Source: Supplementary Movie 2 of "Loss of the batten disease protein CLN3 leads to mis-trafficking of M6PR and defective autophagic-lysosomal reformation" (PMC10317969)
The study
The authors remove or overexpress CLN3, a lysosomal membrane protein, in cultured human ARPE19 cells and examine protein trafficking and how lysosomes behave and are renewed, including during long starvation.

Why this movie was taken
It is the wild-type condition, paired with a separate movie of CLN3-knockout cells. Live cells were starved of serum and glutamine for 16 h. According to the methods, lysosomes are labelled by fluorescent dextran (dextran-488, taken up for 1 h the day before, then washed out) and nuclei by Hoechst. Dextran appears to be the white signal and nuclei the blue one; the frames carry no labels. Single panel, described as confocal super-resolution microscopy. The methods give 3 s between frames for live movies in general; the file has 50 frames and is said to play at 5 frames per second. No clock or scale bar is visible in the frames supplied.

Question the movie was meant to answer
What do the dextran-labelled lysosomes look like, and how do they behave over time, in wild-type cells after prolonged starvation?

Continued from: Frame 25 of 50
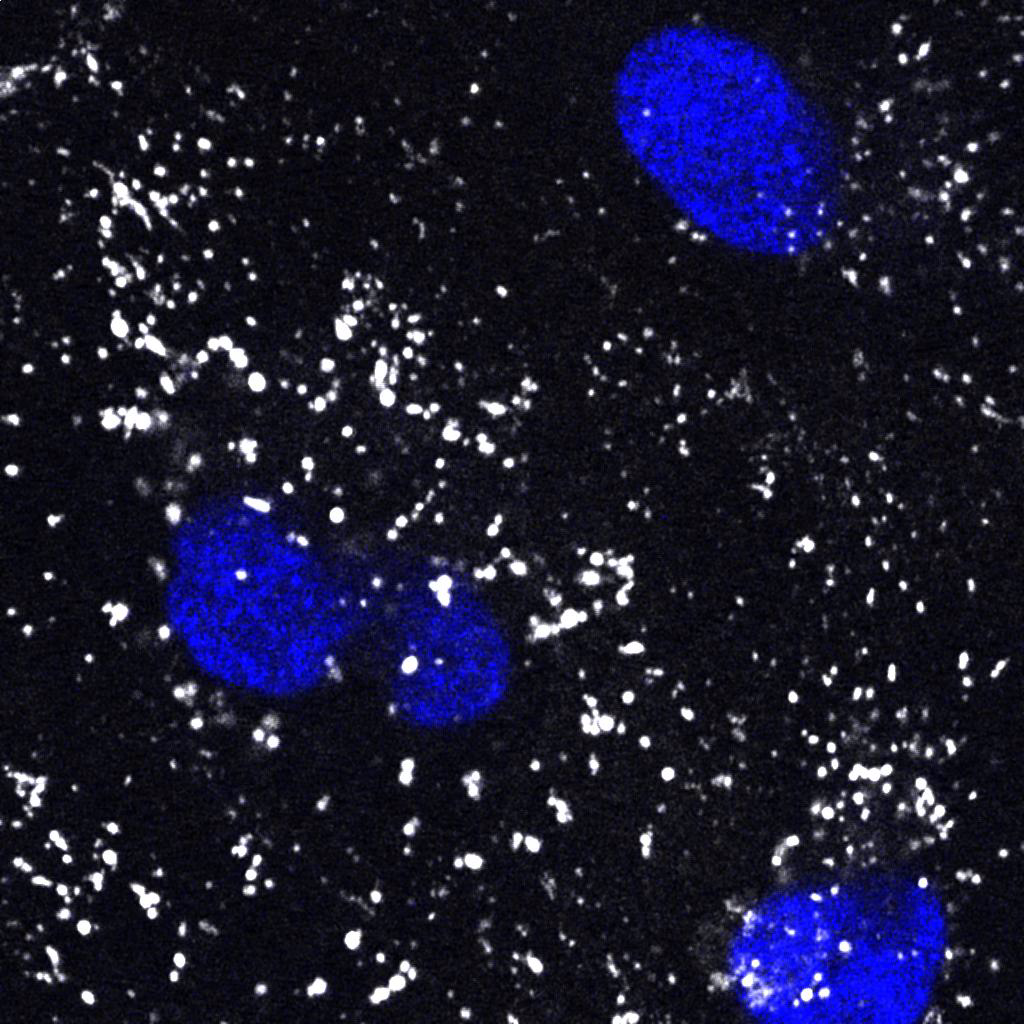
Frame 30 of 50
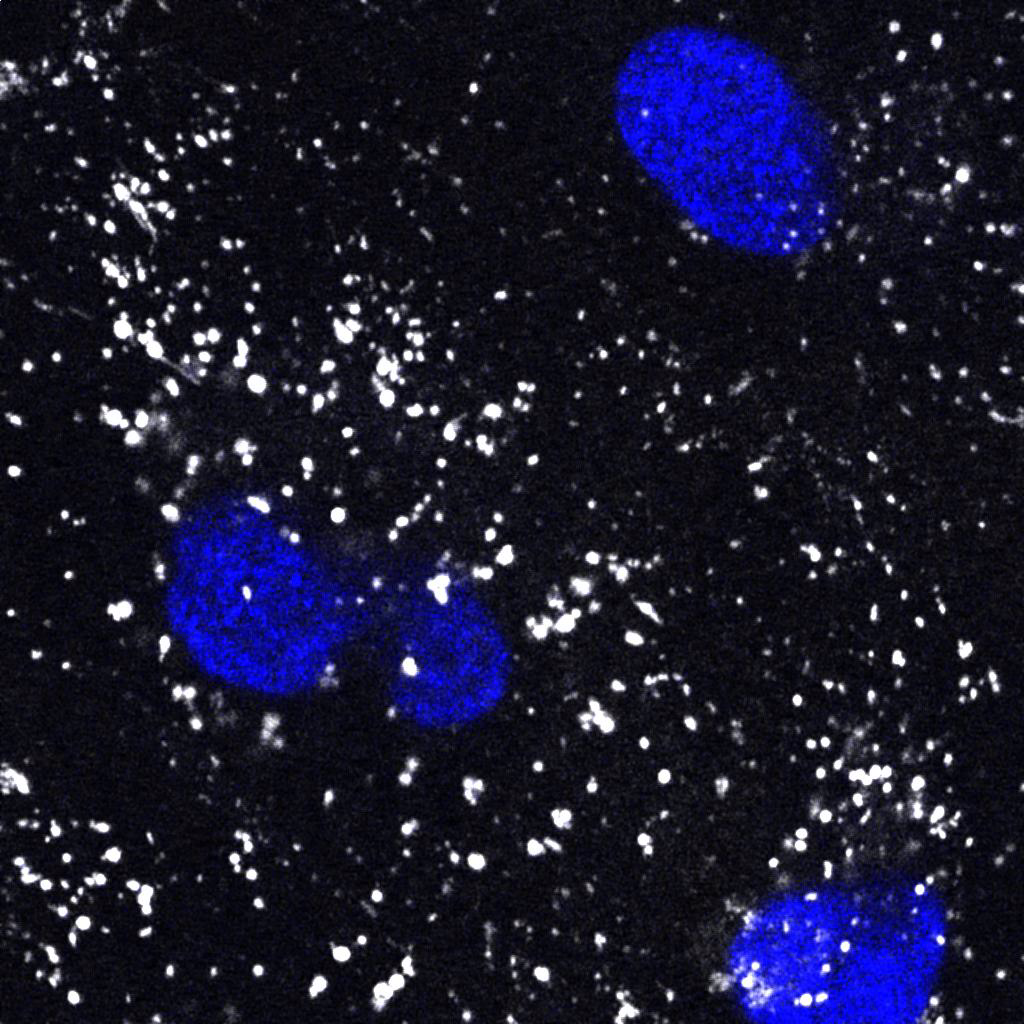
A second peripheral lysosome now draws out a longer-lived tubule. In frame 27 a bright body above the paired nuclei extends a tapered arm toward them, which thins into a dim thread, about a quarter as long as a nucleus, still attached in frame 30 (about 9 s if the 3 s setting applies). Thinning while its base stays bright fits membrane drawn out along a microtubule while the dextran cargo stays behind. Farther out, the bright lysosome that tubulated earlier keeps a tail that is longest in frame 26, shortens, then lengthens again by frame 30, so extension there is reversible.

Beside the paired nuclei, a lobe at the cluster's outer edge tapers away in frame 29 and lies apart as a spindle one frame later. This is a candidate for separation, but a whole lysosome pulled off by motors would look the same, and no neck is seen breaking. The lysosome that left earlier rounds up nearby, so its elongation was temporary. Farther out, dim puncta form a beaded arch lasting from frame 28 to 30, either a swollen tubule or small lysosomes sharing a track. Most round lysosomes stay nearly fixed.

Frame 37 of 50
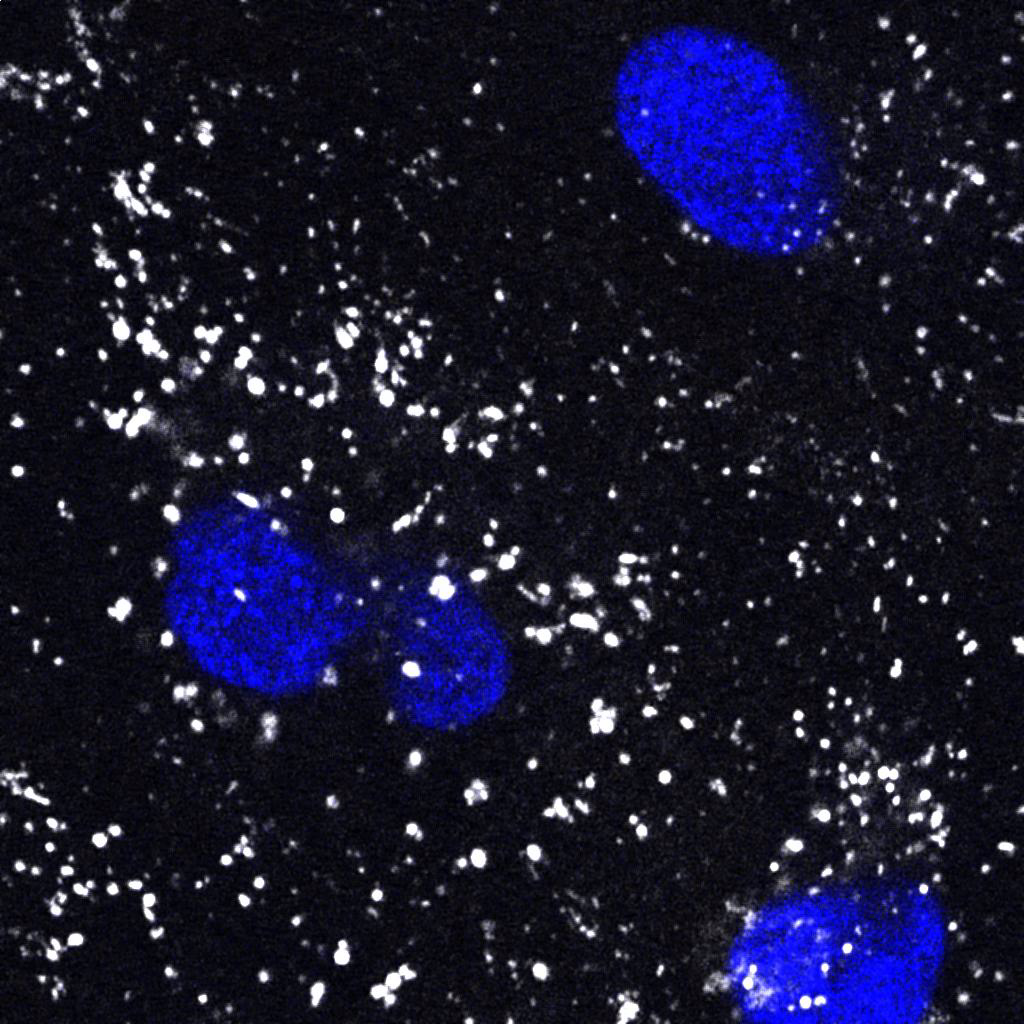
Transport in the wild-type cells now runs both ways, and lysosomes that had left the cluster beside the paired nuclei come back. The round body that departed earlier steps back toward the cluster in frame 32 and then stays. The spindle seen apart in frame 30 shifts slightly closer and shows a thin tail toward the cluster in frames 32 and 33. This weakens it as a scission product: it was more likely a whole lysosome still tethered, or switching between kinesin and dynein. The cluster's straight row then loosens into distinct, partly elongated bodies.

Tubules differ in lifetime. The long peripheral thread stays attached through frame 33, about 18 s after its arm appeared if the 3 s setting applies, is a shorter, thicker arm in frames 34 to 36 and is gone by frame 37. Shortening back into its body favours retraction over a cut. In the crowd above the paired nuclei, a bright body bears a fine upright thread through frames 34 to 37, and a hooked strand forms beside it. The beaded arch collapses by frame 33, later leaving a dim loop. The row of puncta above the paired nuclei becomes nearly continuous at its nuclear end, either one beaded tubule or crowded lysosomes.

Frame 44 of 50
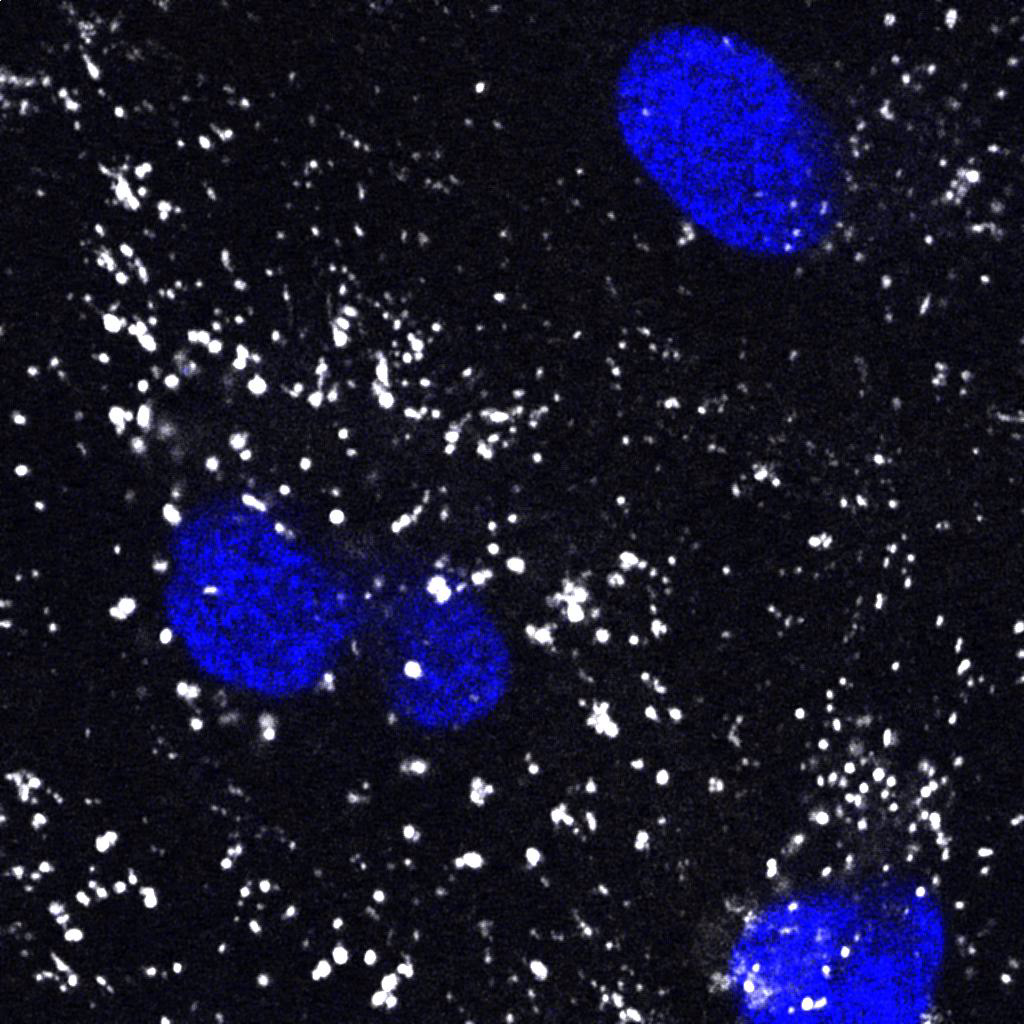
The wild-type lysosomes regroup beside the paired nuclei while tubules keep turning over elsewhere. The loose, partly elongated bodies gather into a lobed clump by frame 41, which persists through frame 44, probably through dynein-driven convergence and tethering; fusion cannot be judged because the lobes stay unresolved. On the way, a body at the cluster's outer side shows a tapered tail in frame 39 that is gone by frame 41, another brief extension with no visible cut.

In the far periphery, the bright lysosome that tubulated earlier has not moved, yet it sends out a thread again in frame 38 and keeps a short one, of varying length, through frame 44. A fixed body with renewed threads suggests repeated tubulation from one site. The upright thread in the crowd above the paired nuclei shrinks away after frame 38, the hook there straightens, and two bodies now look joined in an upright strand. The dim loop below the cluster opens into a chain by frame 38, appears as a short rod in frame 42 and then as puncta; a tubule fragmenting or small lysosomes rearranging would fit equally well. The strand above the paired nuclei looks beaded again in the same place. No scission is resolved.

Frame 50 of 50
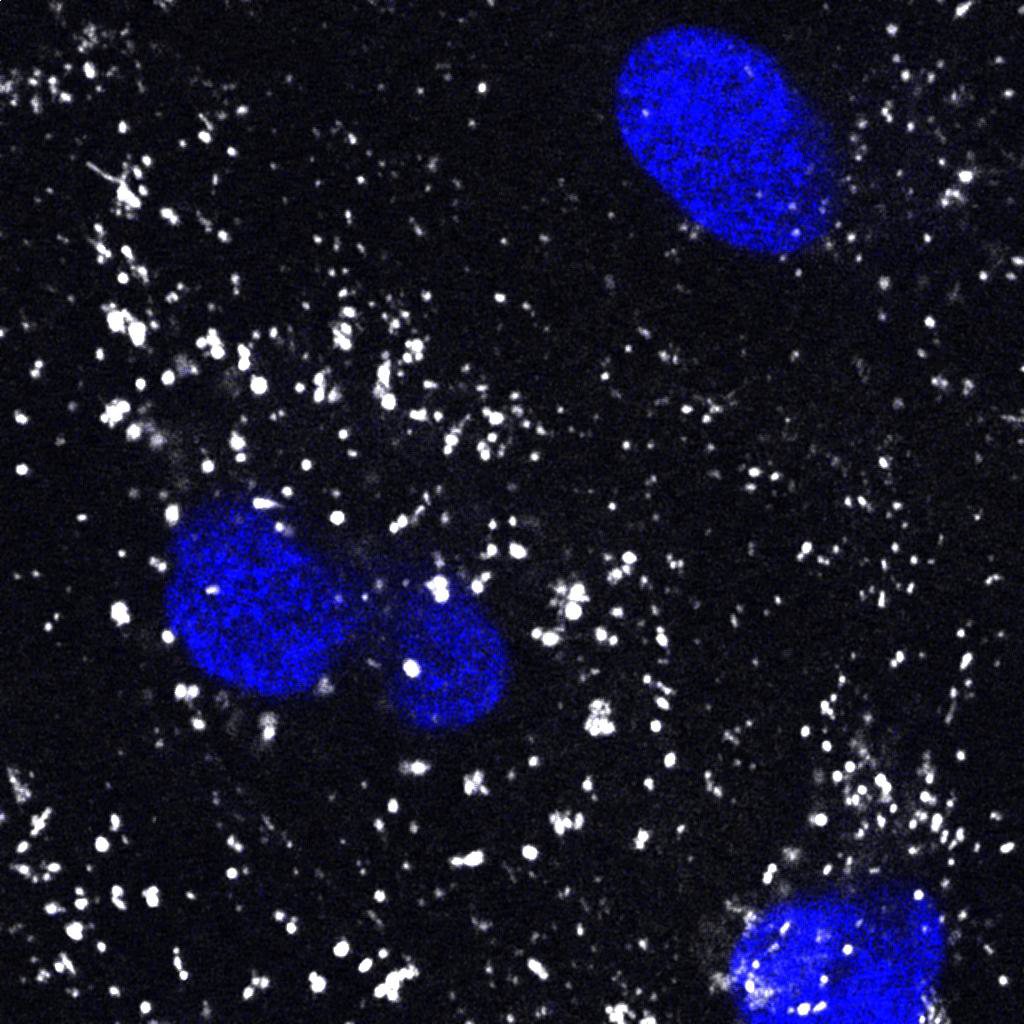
The wild-type cells still make lysosomal tubules as the movie ends. In the lysosome-rich periphery above the paired nuclei, the bright, stationary lysosome that bore a short thread in frame 44 keeps remodelling it: the thread is long and curved in frame 45, thick and bright with a round body at its tip in frame 47, partly detached-looking in frames 48 and 49, and straight and attached in frame 50. The return in frame 50 argues against a completed cut, though a new thread could have replaced the old one. Near the lower nucleus, a small lysosome appears with a thin thread in frame 46 and keeps one, beaded at times, to the end.

Beside the paired nuclei, the lobed clump persists with distinct round lobes, and the smaller clump below it keeps several small lobes. This favours tethered lysosomes over complete fusion. The beaded strand above the nuclei barely changes.

Overall, most lysosomes stay round and confined while a minority tubulate, travel and regroup within seconds. That fits reformation-like remodelling. The rod freed near the lower nucleus at frame 4 is the best scission candidate, but no maturing new lysosome was seen, and CLN3's role needs the knockout comparison.

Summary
These ARPE19 lysosomes hold dextran in their lumen. In other cells starved of serum and glutamine, mTOR activity recovers at about 8 h (PMC4585463); autolysosomes then extend tubules, driven by clathrin and the kinesin KIF5B, that are cut into new lysosomes (PMC6697732). Here, over about 2.5 min (50 frames, if the 3 s interval applies), most lysosomes stayed round and confined: among those that could be followed, about two thirds ended within a twentieth of a nucleus's length of where they started about 27 s earlier.

A minority changed shape or travelled. Near the lower nucleus a tubule lengthened, and in frames 3–4 (6–9 s) a dim rod parted from it; a similar rod then drifted there, with gaps, through about frame 21 (60 s). Other threads came and went: beside the paired nuclei in frames 11–12 (30–33 s) and 18 (51 s), and a peripheral one in frames 27–33 (78–96 s) that shortened before it was lost. One stationary peripheral lysosome made threads in most frames to the end (147 s). Whole lysosomes left the cluster beside the paired nuclei in frames 16–17 and 22–24 and one returned by frame 32 (93 s), probably by alternating kinesin and dynein transport. The cluster regrouped by frame 41 (120 s).

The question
The movie answers the question partly. Wild-type lysosomes after 16 h of starvation are numerous, mostly separate round bodies, near nuclei and in the periphery (frames 1 and 50). A minority form thin tubule-like threads throughout (for example frames 1–3, 14–24, 27–33, 38–50), and some lysosomes move between groups.

These forms fit reformation tubules. The rod at frames 3–4 is a scission candidate, but no neck was seen breaking and no new lysosome matured from it, so completed renewal is not shown. Dextran signal fell by about a fifth, so late, dim tubules may be missed. In the paired knockout movie, lysosomes look larger, rounder and more crowded around nuclei, with threads rare to the eye; at least one faint, lasting thread is present there, and automated counts did not separate the two movies reliably. That is one field each, without a fed control, so it suggests a need for CLN3 without establishing it.

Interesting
1. One bright lysosome in the periphery above the paired nuclei stayed almost in place for all 50 frames while its threads changed direction, number and length (frames 5, 14–16, 17–22, 38–50). It may be primed to tubulate, or sit where microtubules converge. Confidence is high for recurrence, low for cause. Co-imaging LAMP1, microtubules, clathrin and KIF5B would test this.

2. The rod near the lower nucleus appeared where a tubule's bent tip had been (frames 3–4); later rods of similar length reversed direction (frames 13–18) and bent into an L (frames 19–20). It may be a severed tubule that stays tubular for up to a minute instead of quickly rounding up. Confidence is moderate for a free tubule, low to moderate for scission, because it jumped in frame 9 and was lost in frame 12. Faster z-stacks with a membrane label, and dynamin inhibition, would test this.

3. In frames 18–23 a lysosome seemed to move along the path of its own extension, then joined another group through a thin bridge. Tubulation may sometimes serve transport or contact rather than renewal. Confidence is low to moderate, because identity was inferred across frames. Faster tracking with kinesin inhibition would test it.

